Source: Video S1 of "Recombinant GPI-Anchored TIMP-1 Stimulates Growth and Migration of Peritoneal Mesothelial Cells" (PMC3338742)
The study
The authors add a GPI anchor to human TIMP-1, an inhibitor of matrix metalloproteinases, so that it inserts into cell membranes. They test what it does to primary human mesothelial cells from omental tissue, including in a culture wound model.

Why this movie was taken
It is the medium-only control of the wound assay; other movies show vehicle, rhTIMP-1 and two doses of TIMP-1-GPI. Cells were plated in the two reservoirs of an ibidi culture insert (3000 cells each, 500 µm separating wall). Removing the insert left a cell-free gap, which was washed before medium was added. Single panel, transmitted light (looks like phase contrast), no fluorescent marker described, inverted microscope, 37°C. The two white lines are not explained; at the start they lie roughly along the gap edges. The printed clock runs from 0 to about 23 h; the paper gives the frame interval as both 7 and 10 min. Scale bar 100 µm.

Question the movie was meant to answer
How do untreated mesothelial cells bordering the gap behave over about a day, and how does the gap area change?

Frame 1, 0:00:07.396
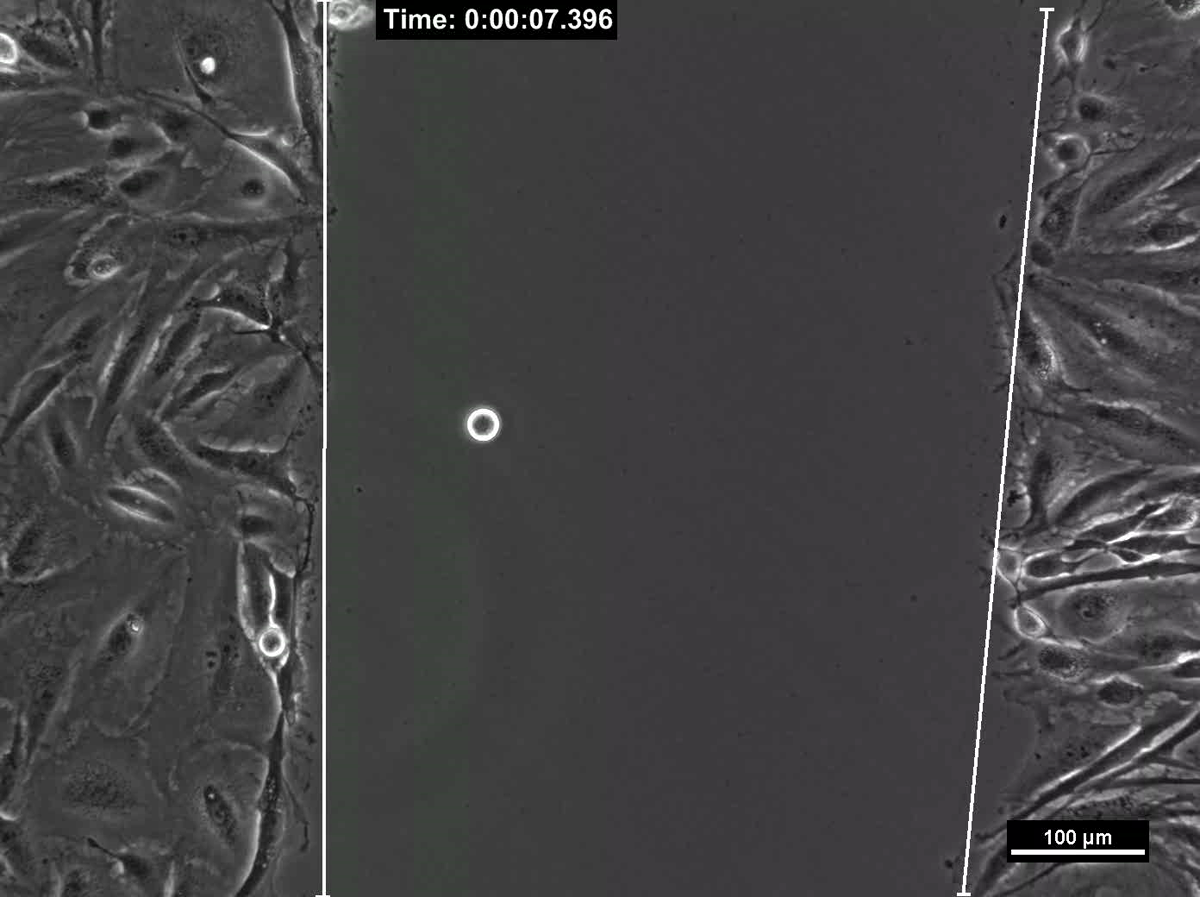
Human mesothelial cells, the flat cells that line the peritoneum and omentum, are sitting here as two sheets facing a strip of bare substrate. In the body they form a continuous, low-friction layer, and when it is breached, cells at the border flatten, extend actin-driven lamellipodia and migrate in, while proteases such as MMPs can remodel matrix and shed surface proteins. TIMP-1 restrains MMPs, so this medium-only culture gives the baseline against which the anchored inhibitor is judged. Because the insert kept the strip empty rather than scraping cells away, the stimulus is mainly a newly freed edge, with little of the debris and injury signalling of a scratch.

At the start the cells have barely entered the gap, which still measures about 480–540 µm, close to the 500 µm wall. Both borders keep the barrier's straight outline, some cells lie along it, and others end in short, dark spikes, probably retraction fibres or adhesions, rather than broad lamellipodia. The cells vary from broad and spread to spindle-shaped, the latter common in cultured mesothelium and possibly reflecting a partial mesenchymal shift. One rounded, phase-bright cell in the gap is probably loosely attached or left after washing; its viability cannot be judged yet.

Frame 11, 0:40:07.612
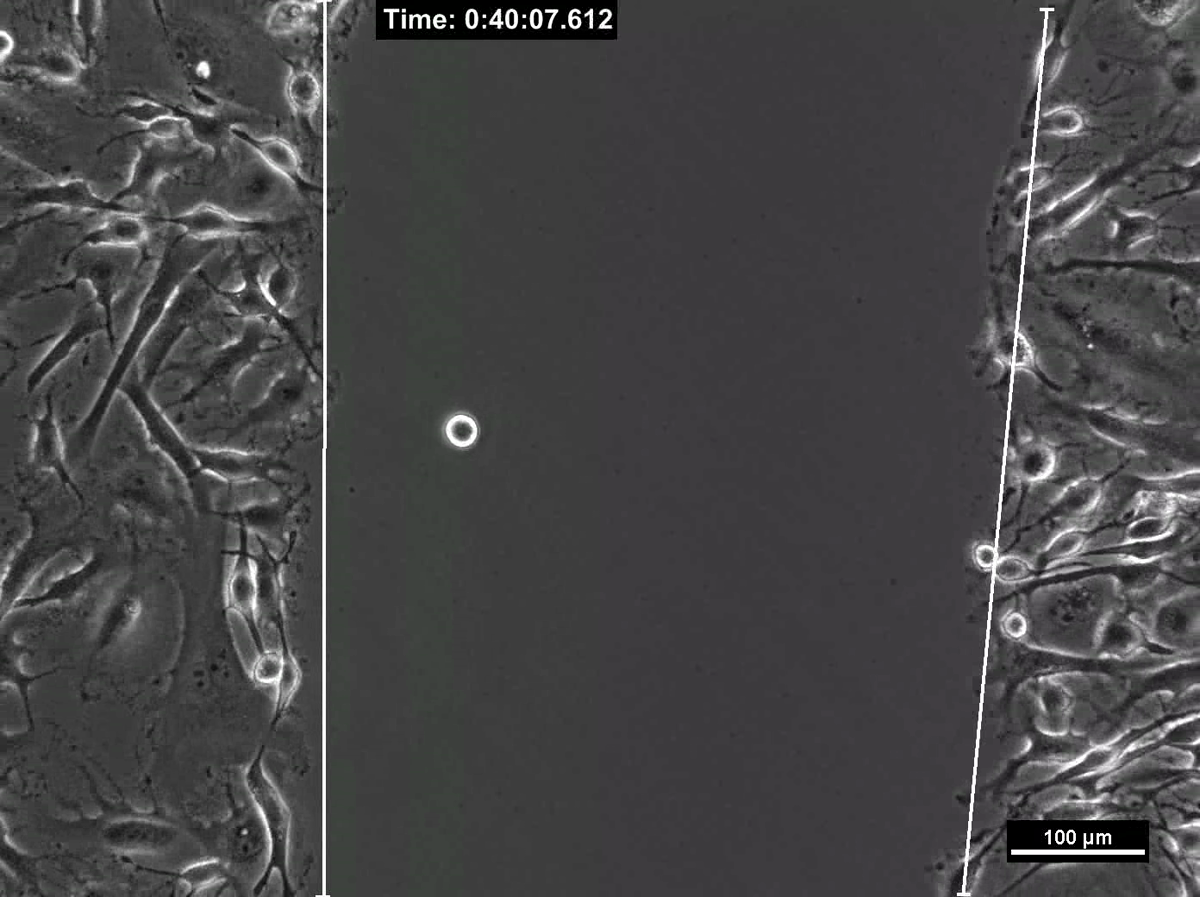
Both mesothelial sheets are contracting rather than advancing. Within the first 20 minutes many cells, deep in the sheets as well as at the edges, pull in their thin, spread margins. By 40 minutes their bodies are narrower or rounded and more phase-bright, with thin, branched processes left behind. Such processes are typical of retraction fibres still holding at old adhesion sites, which strengthens the earlier reading of the spikes.

Because the change is so widespread, a free-edge signal is an unlikely sole cause. Washing, the medium change or a shift in temperature or pH probably raised actomyosin tension or weakened cell–cell and matrix adhesions; the movie cannot separate these. Rounding in so many cells at once also argues against mitosis.

The gap is essentially unchanged: only a thin fringe and one rounded cell protrude slightly past one border, without a broad lamellipodium. The isolated cell shifted about 15–20 µm early on but has not spread, so it probably remains loosely attached.

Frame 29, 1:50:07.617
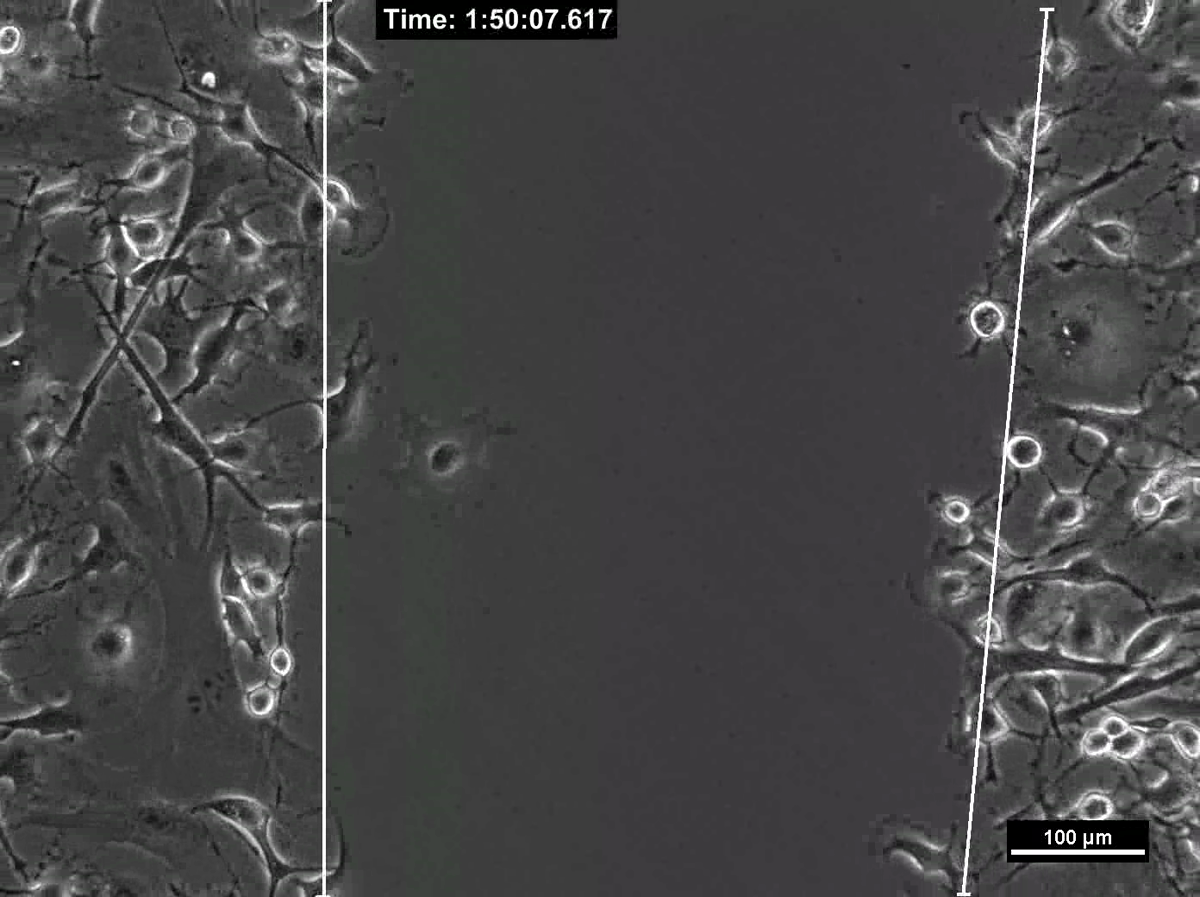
The mesothelial cells are switching from contraction to protrusion, and the first border cells are entering the gap. From about 1:10 thin lamellae push past one border, and by 1:40–1:50 fan-shaped ones cross the other, reaching roughly 40–65 µm in places. Branched actin polymerisation and new integrin adhesions probably drive them. The advance is patchy, by individual cells rather than a cohesive front, and most of the gap is still bare.

The isolated cell is alive, and loose attachment was only temporary: it is round at 1:10, flat by 1:20, and has an irregular, spread margin by 1:50. Its abrupt spreading without neighbours shows that the bare substrate supports adhesion.

Retraction persists in many cells within the sheets, but some of the rounding is mitotic. One large round cell near a border pinches into two equal halves by 1:20, the halves separate by 1:30, and both flatten by 1:40–1:50; this sequence is best read as cytokinesis, even though chromosomes are not visible. In the opposite sheet another rounded body becomes bilobed at 1:40 and two bodies at 1:50, probably a second division.

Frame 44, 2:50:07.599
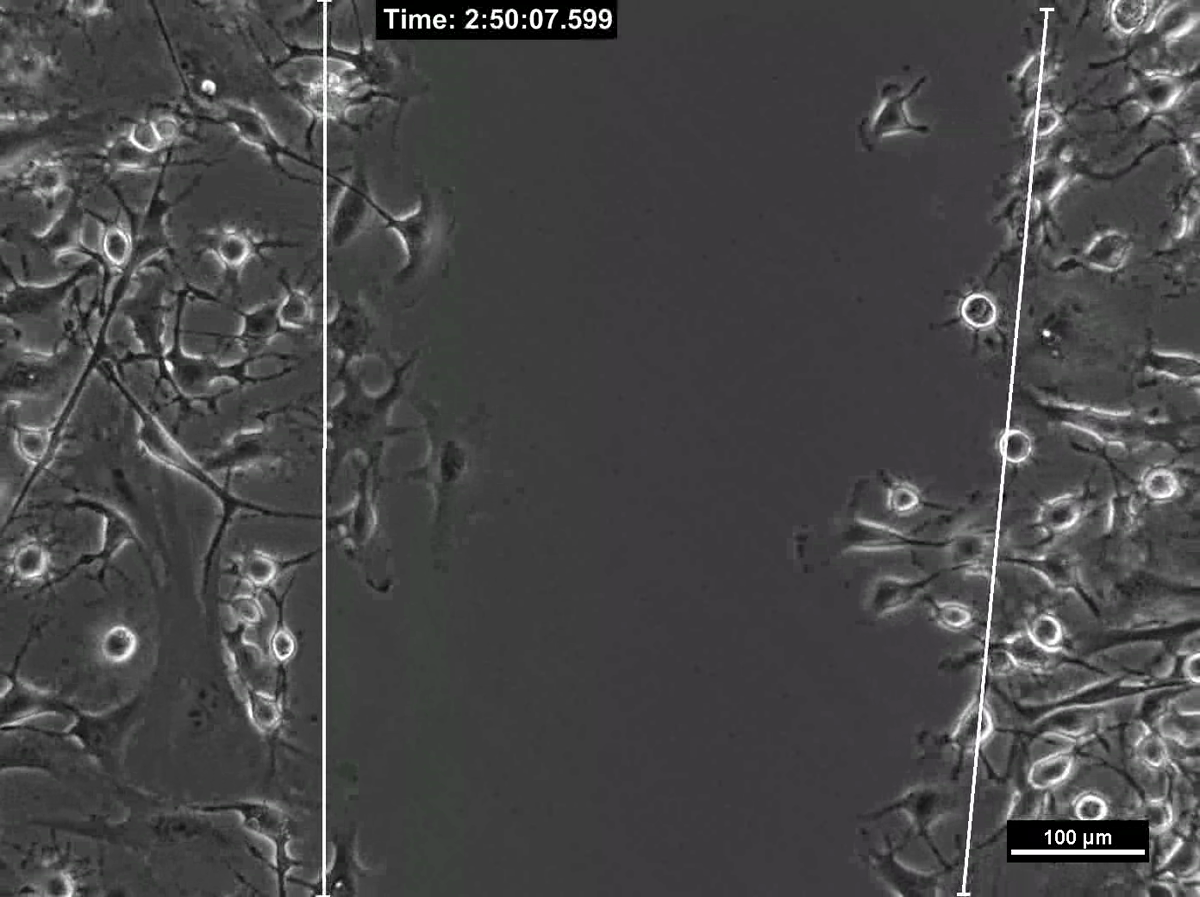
The border mesothelial cells have gone from putting out lamellae to moving their whole bodies into the gap, mainly as individuals and loose strands. At the most advanced site, several elongated cells move out side by side behind broad, thin lamellae. Their tip goes from about 65 to 150 µm past the border line in an hour, while neighbouring stretches barely move. This suggests polarised crawling, probably with Rac-driven actin assembly in front and myosin-driven retraction behind.

Another border cell stretches a tail, breaks free of the sheet around 2:30 and crawls on alone, so cell–cell junctions are weak enough for single-cell escape. This fits the suspected partial mesenchymal shift, without proving it.

Opposite, cells reach about 90–100 µm and apparently touch the isolated cell, which reshapes but hardly travels. Two border cells stay round throughout, longer than most mitoses last, so they are probably poorly attached or arrested. Within the sheet, the tight rounded cluster, at least two of whose members probably come from the recent division, flattens and disperses by about 2:40. Some of the rounding is therefore transient and mitotic rather than loss of adhesion.

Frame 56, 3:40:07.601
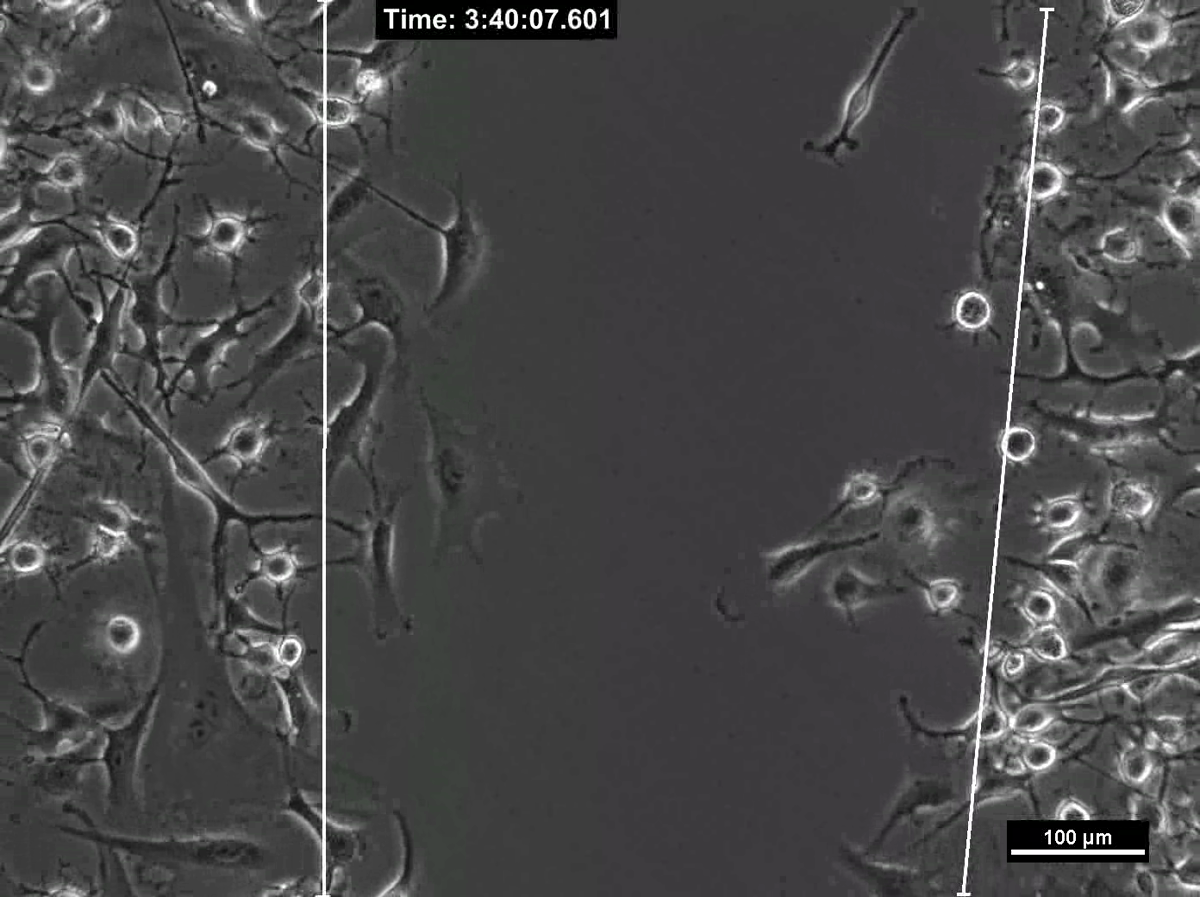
The mesothelial cells are invading the gap as detached individuals and a small loose group, not as a closing sheet. In the most advanced group, the leader crawls roughly 50-60 µm in 50 minutes, about 1 µm/min, behind a very thin, ruffled edge now about 200 µm past the border. The cell behind it is tethered to the sheet at first, then its rear connection disappears and it flattens into a broad, spread cell. This sequence fits front adhesion and traction, rear release, then relaxation; the sheet does not visibly refill the space behind.

The lone escapee stretches from a compact, multi-pointed shape into a bipolar spindle over 100 µm long, oblique to the gap. Its opposite ends probably pull against each other, so motility has not become directed closure.

Across the gap, a tailed cell advances about 30 µm, while the isolated cell spreads further without travelling. Both persistently round border cells stay round, and other cells round up along that border, so retraction still competes with advance.

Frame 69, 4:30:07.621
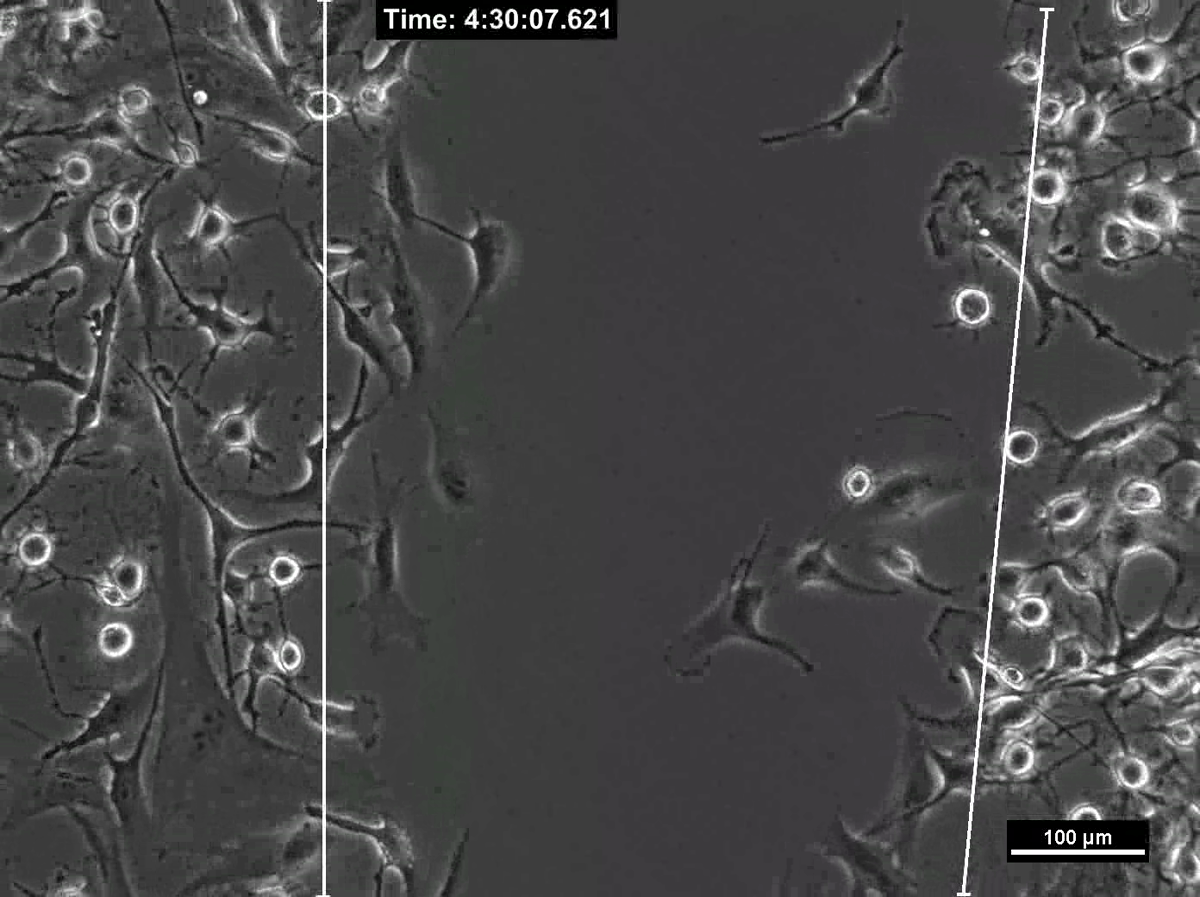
The mesothelial cells are still invading singly, and the most advanced group is coming apart. Its leader keeps a rear strand to the cells behind until about 4:00, then lets go and becomes three-pointed. Its body moves roughly 60–70 µm in 50 minutes while its thin front gains only about 35–40 µm, so rear release and contraction probably pull the body up behind edge adhesions. The front is now near mid-gap. Two smaller cells follow, one changing from rounded to tailed, so rounding there did not prevent migration.

New recruits are polarising. From about 4:00 a border cell pushes a ruffled lamella from roughly 30 to 70 µm past its line, its rear stretched back into the sheet. Across the gap, a tethered pair moves inward while others elongate along the edge, suggesting contact without a cohesive front.

The lone spindle forks one end, then extends one long process deeper into the gap. Its body barely travels, so it is reorienting rather than advancing. The two persistently round border cells remain round.

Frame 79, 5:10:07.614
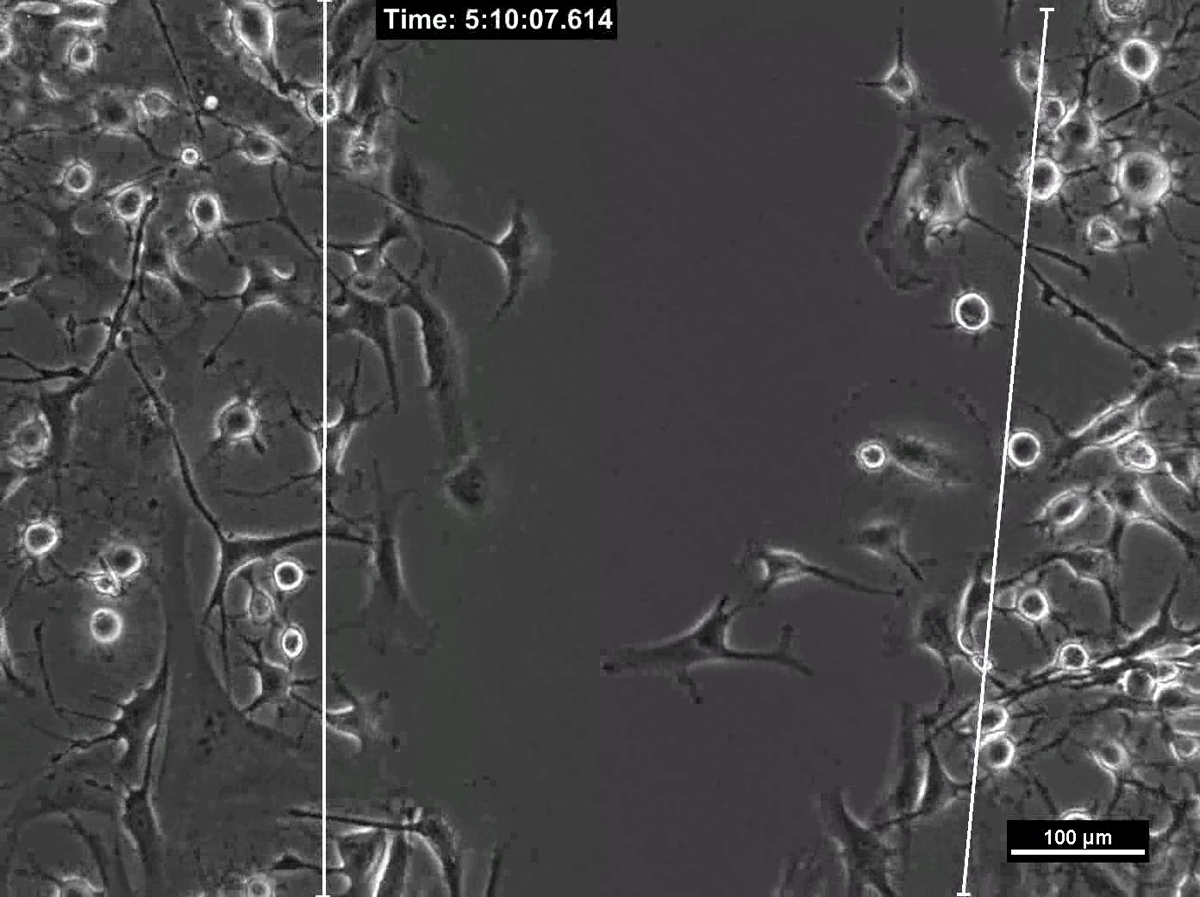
The recruit that began polarising earlier has now moved its body out of the sheet. Its ruffled lamella goes from about 70 to 115 µm past the border and broadens along the gap, mostly after 4:50. The body follows and the rear thins to a strand still reaching back across the border. Actin assembly is probably widening the front while myosin pulls the rear along.

The leader is now past mid-gap: its front gains about 45–50 µm in 40 minutes, and the cell elongates across the gap. Of its followers, one crawls about 25 µm and the other goes from compact to flat and spread. Across the gap, a tethered cell advances about 25 µm.

The lone spindle loses its long process by 4:50 and becomes compact, its body slightly nearer its origin. That extension was therefore exploratory: its adhesions probably did not hold, or polarity collapsed. The two round border cells still do not spread, and much of the gap remains bare.

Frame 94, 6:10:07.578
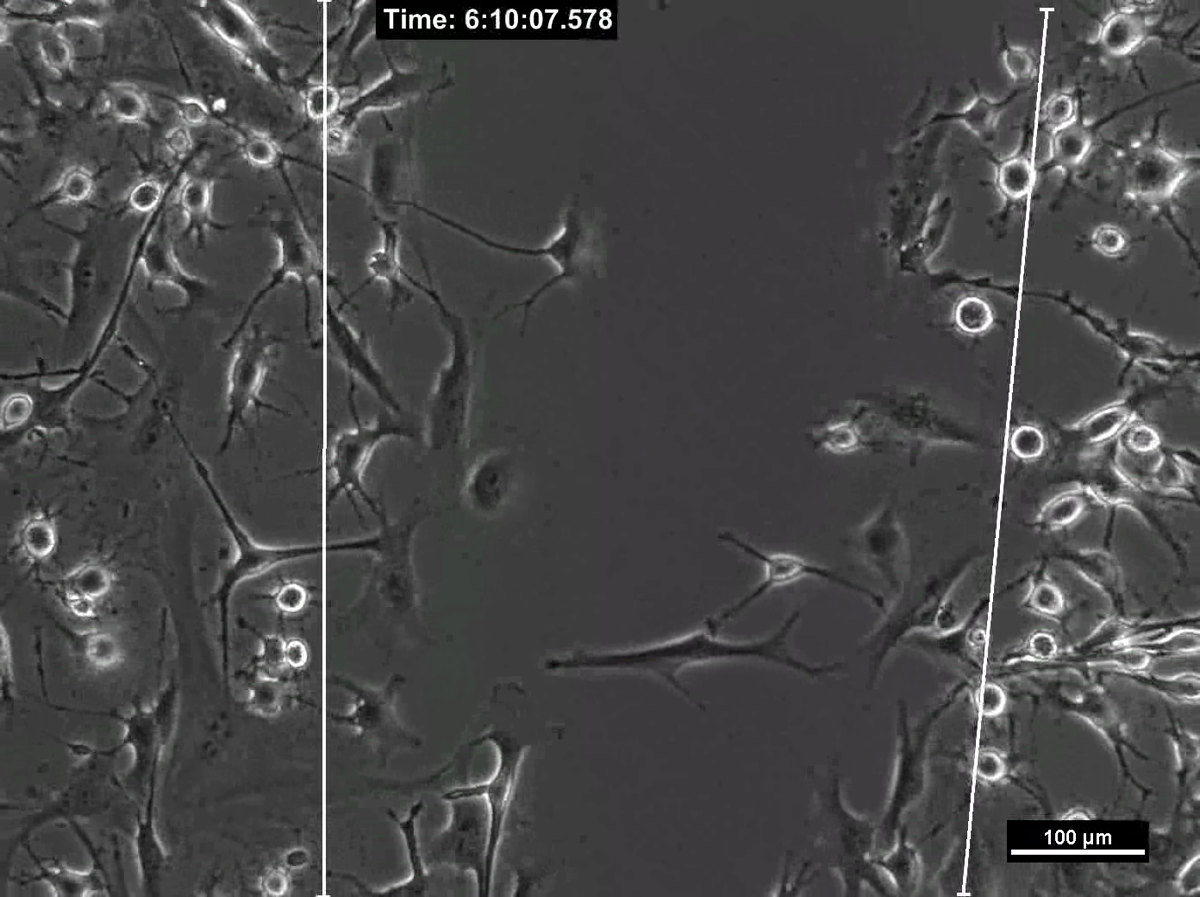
The opposing mesothelial fronts are about to meet locally, through a few stretched cells rather than sheet closure. The leader's tip gains about 40 µm in an hour, slower than before, while its body shifts under 20 µm and its rear lengthens backward. Its adhesions probably grip at both ends, so protrusion now exceeds translocation. Across the gap, a group pushes about 50 µm further, its faint lamella ending within roughly 30–50 µm of that tip. A long-tethered cell also advances 35–40 µm without releasing its tail.

The lone escapee turns back: by 5:20–5:30 it lies on the end of the broad recruit, and by 6:10 it has crawled on towards the border it came from. Without neighbours its polarity was evidently not fixed toward the gap. The recruit spreads very thin until about 5:30, then loses much of that width by 6:10, so its protrusion was not stably anchored; contact with the returning cell may have contributed. Lower on the same border, a compact cell flattens and gains about 35 µm.

A round cell lying against a flattened neighbour in the gap starts elongating after 5:40, so rounding can reverse. The two persistently round border cells do not change. Most of the gap remains bare.

